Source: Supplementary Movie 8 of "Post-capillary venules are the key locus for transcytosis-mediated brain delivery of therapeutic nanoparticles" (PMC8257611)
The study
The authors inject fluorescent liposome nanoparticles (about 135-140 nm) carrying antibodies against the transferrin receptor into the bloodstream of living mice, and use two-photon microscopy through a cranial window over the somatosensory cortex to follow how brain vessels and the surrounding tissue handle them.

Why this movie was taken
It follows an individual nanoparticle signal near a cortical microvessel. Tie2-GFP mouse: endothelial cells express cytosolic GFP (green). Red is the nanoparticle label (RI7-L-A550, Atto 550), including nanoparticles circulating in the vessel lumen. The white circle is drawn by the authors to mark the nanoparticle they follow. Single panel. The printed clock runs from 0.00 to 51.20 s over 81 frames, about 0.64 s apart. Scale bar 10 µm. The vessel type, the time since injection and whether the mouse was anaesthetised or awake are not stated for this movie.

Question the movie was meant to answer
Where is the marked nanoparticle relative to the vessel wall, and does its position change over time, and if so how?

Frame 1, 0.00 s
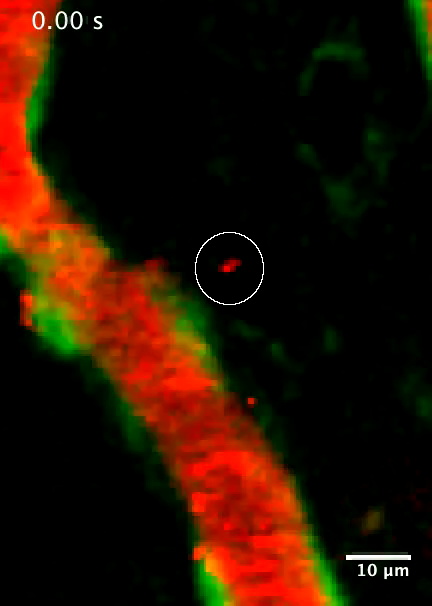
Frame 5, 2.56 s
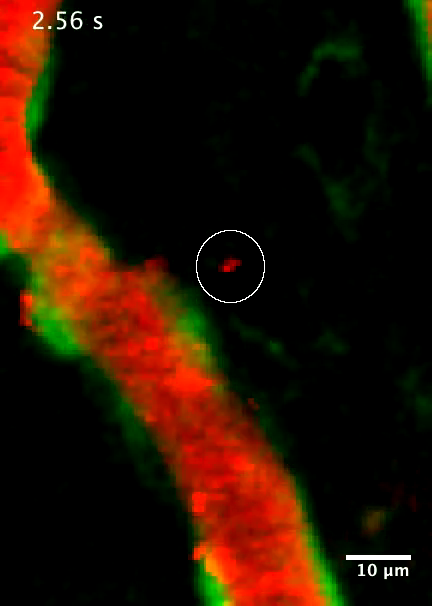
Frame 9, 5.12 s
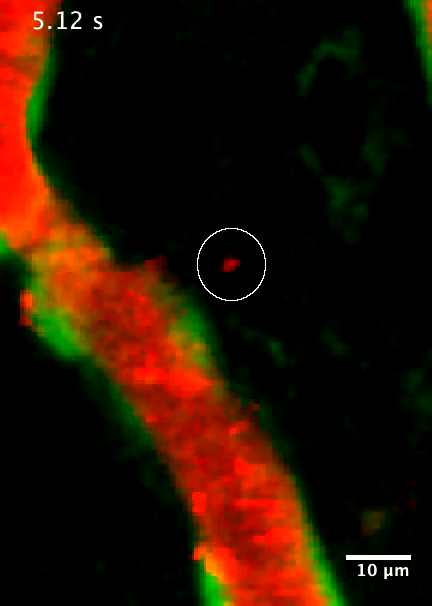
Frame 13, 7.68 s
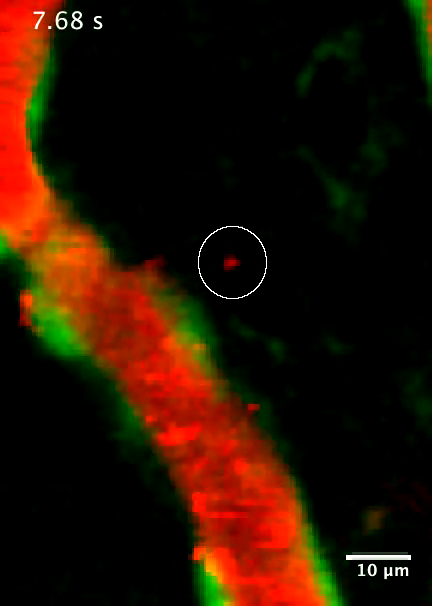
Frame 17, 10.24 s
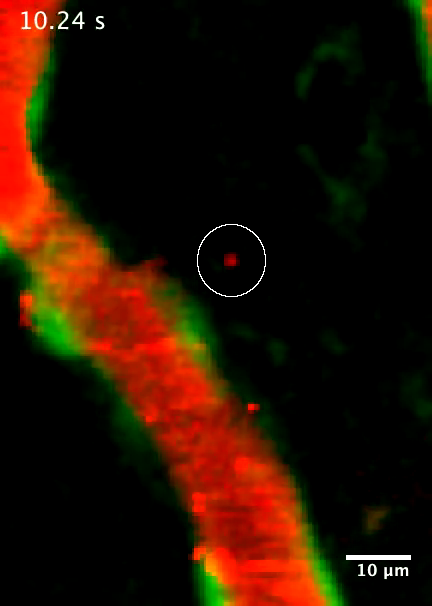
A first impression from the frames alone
A wall punctum travels several micrometres along the vessel, roughly opposite to the carrier. Seen: a compact liposome punctum on this edge lies about 6 µm farther along the wall at 34 s than at 0 s, following the wall's contour. It hardly moves for the first 13 s or so, covers most of the distance between about 16 and 30 s, shifts toward the lumen by about 39-41 s and fades by about 43 s. The punctum on the opposite wall stays fixed. Inference: liposome cargo may be carried in vesicles along the endothelium, or in a mural cell or perivascular sheath, parallel to the vessel axis instead of across the barrier. Rolling of a surface-bound liposome is also possible. It dims almost to nothing at times, so successive carriers could imitate one path.

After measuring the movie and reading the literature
A drug particle slides along a vessel wall
In one movie, one unmarked fluorescent drug-carrier spot slides about 4 to 5 micrometres along the edge of a small brain vessel in roughly half a minute and may then turn back; which layer of the wall it is in, and what moves it, could not be tested.

Tests that could not be run come first. Nothing in the movie marks the outer wall, there is one focal plane and one trajectory, and flow direction is unknown. So the compartment and the cause of motion are untested. What follows is one spot in one movie.

Besides the circled carrier, a second liposome spot moves along the edge of this vessel. It holds one position until about 14 s, then passes through adjacent rows of source pixels (0.92 µm each). It covers 4.4 µm in 25 s, with 3.5 µm in the fastest 13 s; counting the dim first frames, 5.5 µm.

The first reader feared that separate spots lighting in turn could imitate a path. The red channel is temporally smoothed, so old positions linger as ghosts. After inverting this filter, none of 38 tested frames holds a comparable second spot along the outbound path, although the dim moments between rows were not tested. The field does not shift, and none of 138 other wall seeds drifted more than 2.7 µm. The outbound movement is real.

The spot does not simply fade at 43 s. It moves inward, dims for about three frames, and a spot appears 2.4 µm back up the wall and continues back. This may be the same particle turning round. The evidence is weaker: this leg overlies the bloodstream signal, where my tracker failed on a control spot, and the seed control does not cover it.

Where is it? It begins 1.2-1.7 µm outside the lumen signal but later lies about 1 µm inside that edge. The paper's particles inside endothelium move about 5 µm in 30 min, and in Movie 4 none of 115 tracks exceeded 1.3 µm in 35 s. The paper's particles leaked outside venules move faster (Fig. 6d,e). Against this, my own Movie 9 tracks reached only 2.45 µm in 20 s, slower than this spot. I favour a liposome loose outside the endothelium (about 50%) over vesicle transport (about 27%), without excluding either. Its steps anticorrelate with the carrier's (-0.65), but two trending tracks cannot show coupling.

The source paper reports the general behaviour, not this spot; Fig. 6c marks only the carrier. Its authors told reviewers that single instances cannot separate diffusion from flow, and this is another single instance. Backward episodes are known for amyloid-beta around veins. This is a modest new case of a known kind. Unsmoothed frames, a z-stack and an outer-wall label would decide the compartment.

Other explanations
1. Motor-driven vesicle in an endothelial or mural cell (~27%). For: 0.26 µm/s with pauses is a plausible motor speed (established knowledge). Against: 0 of 115 tracks in Movie 4 comparable; the paper's 670 particles, picked as most motile, travel about 5 µm total in 30 min. Not excluded: slow sampling.
2. On the luminal face, rolling or carried by a crawling leukocyte (~13%). For: later half overlies the lumen signal; leukocytes take up particles. Against: starts outside the red edge, no cell outline, long pauses.
3. Successive stationary spots (~6% for the outbound leg). Against: ordered adjacent-row steps and no second spot in 38 of 38 tested frames. For: dim gaps between rows were not tested. For the return leg alone a second particle is a serious alternative (~35%).
4. Focal or lateral drift (~4%). Against: static punctum and negligible shift. For: green correlation in one tissue area falls to 0.83, so some axial change is possible.
'Opposite to the carrier': positions correlate at -0.97 and 5-sample increments at -0.65. This counts for some relation, but these are two trending tracks with overlapping windows, against an author-drawn circle; if the return is real, direction is not fixed. Coupling is untested.

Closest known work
Nearest: PMC8257611 (opened, source): same liposomes, fast perivascular movement at venules after laser leakage and after transcytosis; left as new is only this one unmarked spot's wall-following path and possible return. PMC9223597 (opened): amyloid-beta masses move along perivascular space of penetrating arteries and veins, direction unsteady and sometimes backward; differs in tracer, topical application, and larger, slower masses. PMC6242982 (opened): microspheres in pial periarterial space, pulsatile with backflow; not at veins. PMC10931628 (search abstract only): dextran in perivascular space, attributed to diffusion. Six searches of titles and abstracts showed no matching description; this does not prove absence.

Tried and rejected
Linear decay of the smoothing filter from one event: the 46-event median looks exponential. Green edge as wall reference: values jump by tens of pixels. Lumen spot as static control: the tracker wandered over blood signal, which also weakens the return leg. 'Tissue speck' test in a check overlapped the scale bar, discarded. Tracking on undeconvolved frames stayed on a fading ghost at (435,255) and then jumped to the new spot. Movie 7 tracking: linking step too small. Carrier coupling: not established. Not possible here: outer-wall label, z-stack, raw unsmoothed frames, blood-flow direction.

